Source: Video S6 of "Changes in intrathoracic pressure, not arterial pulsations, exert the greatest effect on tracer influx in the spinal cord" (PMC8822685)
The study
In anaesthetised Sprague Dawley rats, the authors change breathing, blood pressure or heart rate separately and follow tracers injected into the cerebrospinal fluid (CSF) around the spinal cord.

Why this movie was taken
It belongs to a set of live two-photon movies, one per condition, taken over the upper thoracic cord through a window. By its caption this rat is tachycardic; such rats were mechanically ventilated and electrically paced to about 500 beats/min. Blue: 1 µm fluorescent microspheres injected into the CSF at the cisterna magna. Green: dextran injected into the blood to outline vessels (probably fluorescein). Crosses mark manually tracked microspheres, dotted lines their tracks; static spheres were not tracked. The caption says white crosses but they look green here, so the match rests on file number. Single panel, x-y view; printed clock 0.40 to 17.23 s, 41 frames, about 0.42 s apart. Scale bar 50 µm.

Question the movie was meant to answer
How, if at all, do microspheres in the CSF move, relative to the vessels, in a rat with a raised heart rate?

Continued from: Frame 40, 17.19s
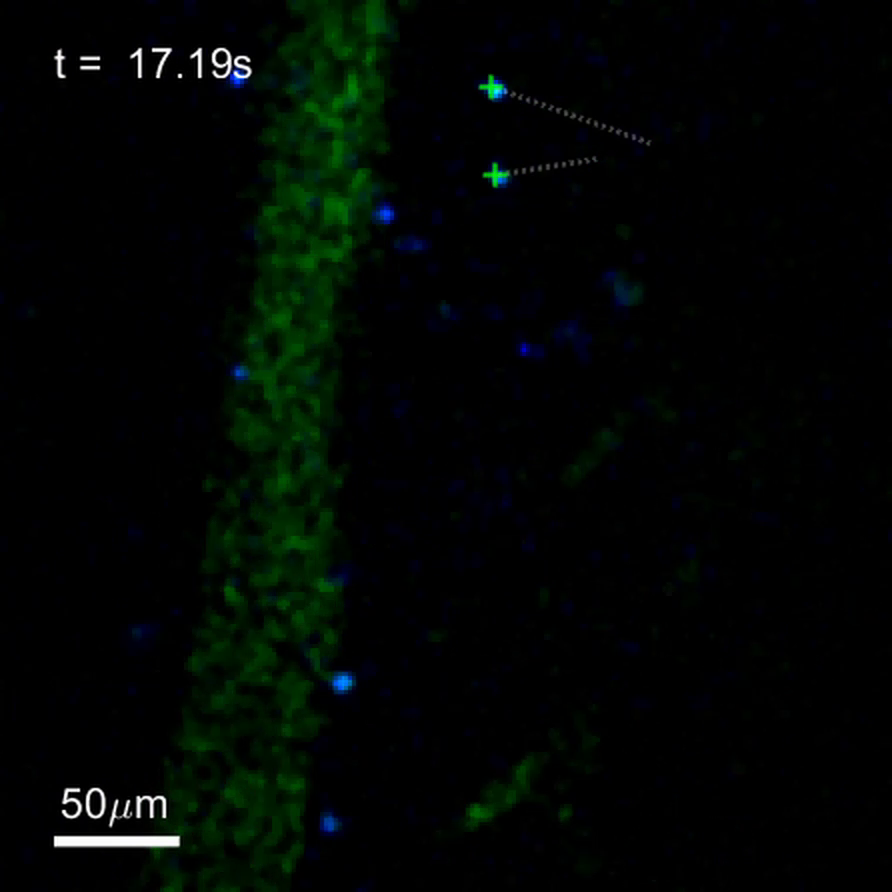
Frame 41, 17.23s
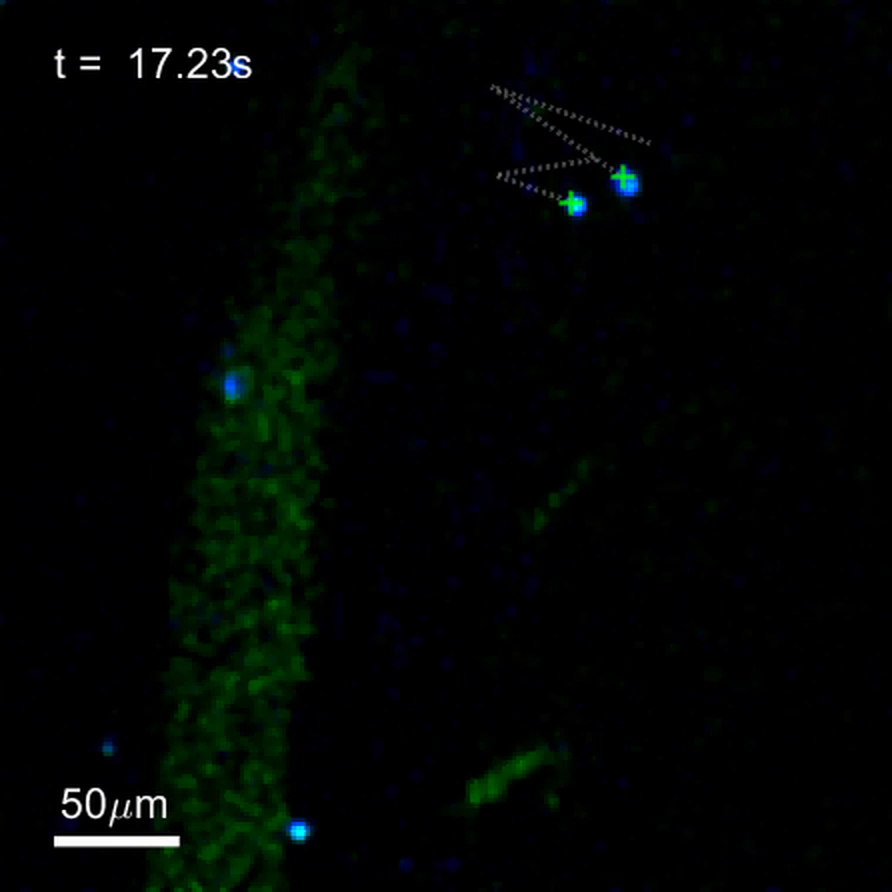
The CSF swings back away from the large vessel, so the surge toward it was mostly the first half of an oscillation. By 17.23 s the two marked microspheres run about 63 and 32 µm outward, roughly 1.7 and 0.9 mm/s. Both end some 17-20 µm from their starts, mainly toward the vessel's lower end. About two thirds of a beat has been sampled, so this offset is not net transport. Their separation returns from 35 to about 23 µm, near its original 22 µm, which makes the doubtful identities more credible and suggests a largely reversible distortion of the flow.

The cord changes depth again: the large vessel fades toward its upper end, and its facing edge retreats about 10 µm, opposite to the spheres, so tissue displacement does not carry them outward. Over the whole movie this depth change repeats mainly about every 0.63 s, several beats long, so the ventilator probably moves the cord more than the pulse does.

Across the movie, CSF repeatedly reverses within a beat, at up to about 2 mm/s, probably driven by the arterial pulse. Any slower net drift remains unresolved, and without a normal-rate rat here, the effect of tachycardia cannot be judged.

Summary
Subarachnoid CSF around the thoracic cord behaves as a fluid shaken back and forth, probably mainly by arterial pulsation, as shown with ECG for pial perivascular CSF in mice (PMC6242982). Microspheres report its motion because diffusion is negligible over one third of a beat. At 1.76-1.84 s, CSF carried spheres 60-80 µm one way and 30-40 µm back. Similar reversals followed at 3.24-3.31 s, beside the large vessel at 6.83-6.92 s and 11.35-11.92 s, on both sides of the field at 12.72-12.80 s, and over and beside the vessel at 13.75-13.83 s. Most runs went roughly along the cord's large vessel, but at 0.40 s they were oblique and at 17.16-17.23 s fluid swung toward the vessel and away again. Tracked steps were 0.3-2.4 mm/s, typically 0.9.

The cord moved too: the large vessel shortened to its lower end at 3.56 s yet ran through the whole field at 13.96 s. This depth change repeated about every 0.63 s, probably with the ventilator, with a smaller faster part. The vessels showed no clear dilation or constriction separable from it.

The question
The movie answers this partly. It shows clearly that CSF oscillates along and sometimes across the large vessel, reversing within a beat (1.76-1.84, 11.35-11.51, 12.72-12.80 and 17.16-17.23 s). The motion occurs within about 10 µm of the vessel and more than 100 µm away, so it is not confined to a perivascular sheath. The vessels' visible shifts are usually smaller than the runs, although tissue motion may contribute.

The movie does not establish net transport. Two runs that seem slow, at printed 7.00-7.80 and 12.30-12.80 s, are probably fast ones lasting under 0.1 s, because the clock misplaces a zero (7.04, 7.08, 12.03, 12.08 s). The longest track then lasts 0.16 s, little more than one beat. Sphere identities are sometimes uncertain, and no tracked frame falls in about a quarter of the slow depth cycle. Without a normal-rate recording of this rat, ECG or ventilator trace, it cannot show what tachycardia changed.

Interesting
1. CSF does not move as one body. At 12.75-12.80 s upper and lower spheres run oppositely, and at 17.16-17.23 s two spheres separate and close again while swinging sideways. A travelling phase difference, shear or swirling could spread solutes even without net flow. I am moderately sure of the differences, less of their cause, since line scanning contributes. Faster ECG-gated imaging with the scan direction reversed would test this.

2. Two rhythms seem to move the cord. A cycle of about 0.63 s explains some 80% of the change in how much of the large vessel is in focus; a weaker one near 9 per second, close to the paced heart rate, appears in the small vessels. The control rat's cord shows matching pairs at about 50 and 280 per minute, as expected for ventilator and heart. I am confident of the slow cycle, fairly confident that it is ventilation, and less sure of the fast one. ECG, airway pressure and brief ventilator pauses would settle it.

3. CSF steps look faster here than in the ventilated control movie, with medians near 0.9 and 0.3 mm/s over 0.04 s. This fits stronger pulse-driven stirring, but each is one rat, one field and a hand-picked set of spheres, so confidence is low. Several rats per group, imaged at the same vessel and depth before and during pacing, would test it.

